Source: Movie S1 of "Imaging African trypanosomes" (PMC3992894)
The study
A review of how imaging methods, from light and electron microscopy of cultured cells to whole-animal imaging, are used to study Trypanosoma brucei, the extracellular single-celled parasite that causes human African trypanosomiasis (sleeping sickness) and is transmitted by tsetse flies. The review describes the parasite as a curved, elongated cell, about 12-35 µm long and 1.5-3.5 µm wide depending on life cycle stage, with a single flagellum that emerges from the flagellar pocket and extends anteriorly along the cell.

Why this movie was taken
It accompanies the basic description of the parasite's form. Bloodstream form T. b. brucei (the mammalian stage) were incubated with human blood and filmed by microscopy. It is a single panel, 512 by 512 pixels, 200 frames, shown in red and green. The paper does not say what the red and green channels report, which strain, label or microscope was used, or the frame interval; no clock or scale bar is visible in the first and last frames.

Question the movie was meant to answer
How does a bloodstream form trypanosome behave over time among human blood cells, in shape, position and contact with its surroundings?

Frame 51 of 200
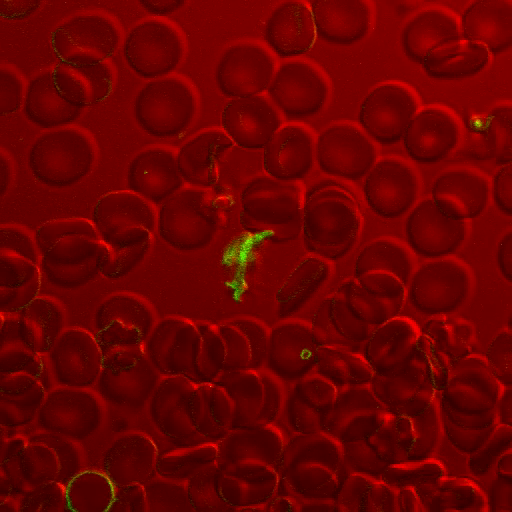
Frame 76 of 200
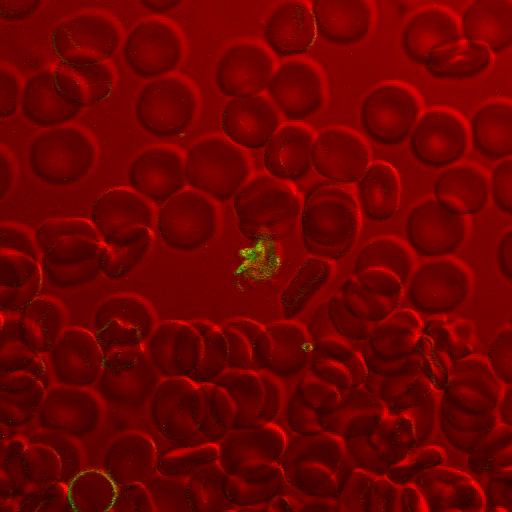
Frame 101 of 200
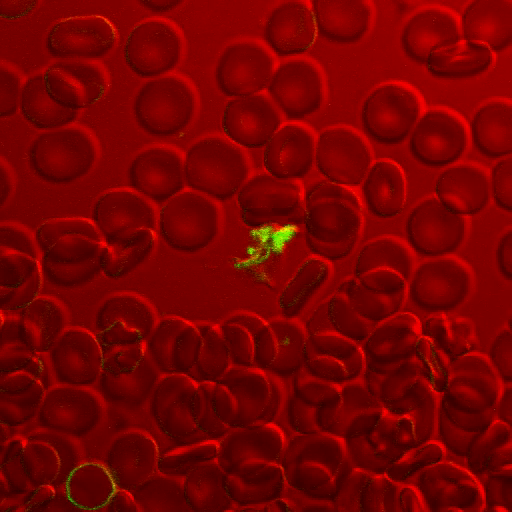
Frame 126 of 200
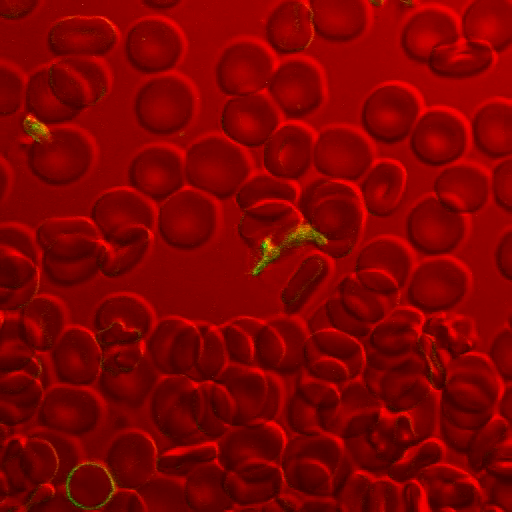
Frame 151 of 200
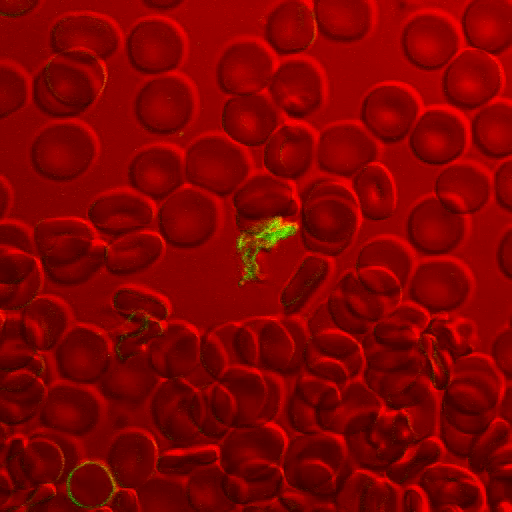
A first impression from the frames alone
Red cell tilt acts like a memory that one parasite contact sets and a later one may reset. Frames: a far sparse-region disc is disturbed by a labelled profile at about 46-51, then stays turned partly on edge in every sampled frame to 131. A labelled profile reaches it again at about 137, and the tilted form is gone by 143. A cell in the opposite sparse region becomes oblong after the 81-96 visit, stays so in samples to about 154, and looks rounder by 176-182, after labelled profiles return at about 165-171. Established: a free disc should settle flat. Inference: these cells have several stable poses, perhaps held by neighbours or the glass, and parasites switch them. The arrangement would then record past parasite traffic long after the parasites leave. The notes report single tilts, not this set-hold-reset pattern.

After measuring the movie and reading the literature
A parasite tipped, later freed, one red cell
In one of eight red cells examined, a trypanosome contact left the cell tipped against its neighbours for about 85 frames until another trypanosome contact freed it; four other cells tipped or bent by parasites were flat or round again within a few frames.

Swimming trypanosomes shove red cells about. The first reader proposed that a red cell's tilt keeps a record of one shove until another erases it. One cell of the eight disturbed cells I followed does this in full; as a general rule it fails.

The clear case is a disc on the right. It was flat at the start. A parasite worked at its rim, lifted it at frames 42-43 and left it partly on edge across its neighbours by 50. It then barely moved: sampled frames 61-131 match the held pose at 0.94-0.99 and the starting pose at only about 0.5. At 136-137 a parasite hit the pile, and both discs lay flat by 143. Whether it was the same parasite is unknown.

The reader's second case is weaker. The upper-left cell was already oblong before the visit said to set it, shifted with its pile at 126-128, and was slowly rounding before the visit said to reset it. A third cell, turned near a passing parasite at 61-63, stayed oblong for a long time and then rounded over 148-162 with no labelled parasite touching it. A fourth, wedged over neighbours, was pushed from one oblong pose to another. The other four cells were tilted or bent by parasites and were flat or round again within a few frames.

What decides between holding and falling? I first thought neighbour support did. Looking closer, simple touching does not: at least three of the four quick cells touch a neighbour. Clear overlap is seen in two of the four long-held cells and in none of the quick ones at release, which favours lodging, but the third cell rounded while its overlap grew. Sticking to glass or a neighbour remains a serious alternative. The hold itself is seen; its cause is untested.

Are parasites the switches? In the sparse half, 58% of 38 lasting local changes had labelled parasite nearby, against 13% for the same places at shifted times (97.5th percentile 24%). So contact matters, yet 42% had no detected label, from defocused parasites or from changes without any. That is association, and these changes include sliding as well as tilt. The layer is a poor record of traffic.

The paper gives the movie one sentence, and none of its three figures shows red cells. Earlier work already reports that T. brucei readily displaces red cells without deforming them. What is left as new is one example of a tilt held and later released. With no clock, depth or parasite-free blood, this is most likely ordinary contact mechanics.

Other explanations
(a) Sticking of the cell to glass or a neighbour holds the tilt in R1: fits the near-still pose over ~85 frames and the failure of simple touching to predict holding; not separable in one focal plane; ~35%. (b) Isolated red cells with several stable poses switched by parasites: against, 4 of 8 cells returned to flat or round within a few frames and no isolated held cell was found; ~5%. (c) Pose changes independent of parasites (flow, slow settling): R1's two switches fall within contacts and the field events exceed time-shifted nulls, but C3's rounding, R2's drift and the 42% of events without label fit it; ~5% for R1, real for part of the rest. (d) Focus or brightness drift: rejected for R1, neighbouring discs unchanged in the same frames. (e) Shape change rather than tilt: R1 is a round disc again by 143, but angle cannot be measured; several quick cells look bent rather than tilted.

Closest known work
Nearest opened: PMC3499580 (passages): T. brucei in fresh mouse blood readily displaces red cells without deforming them, force at least 5 pN and under 100 pN (Video S1). Same: parasites move red cells mechanically. Left as new: one example of a red cell's tilt held for ~85 frames and released on a later contact. PMC4752354 (passages opened): red cells stop or reroute trypanosomes; effect on the parasite. PMC6759355 (passages opened): T. carassii anchors to red cells and is pushed by them. Not opened, listings only: PMC5554189 (aggregated red cell shapes), PMC4992151 (swimming algae displace particles by rare close encounters). Searches in checks listed no report of tilt set and released by a swimmer.

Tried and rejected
First ellipse-fit run returned nothing; faster version in a check, whose lower-left control never fitted (score ~0.1) and is discarded; R1 fit bistable after 142. First event test included surroundings of the resident parasite; repeated without them and with a time-shift null. Green also marks red cell rims, so short-lived excess was used, which misses defocused parasites. Rejected: R2 as a second clean cycle; my own first-draft claim that R1b fell because it had no neighbour to lean on, since it touches its upper-left neighbour. The reader's refuting condition, return to flat without a second contact, is met by R1b and apparently C3, not by R1.

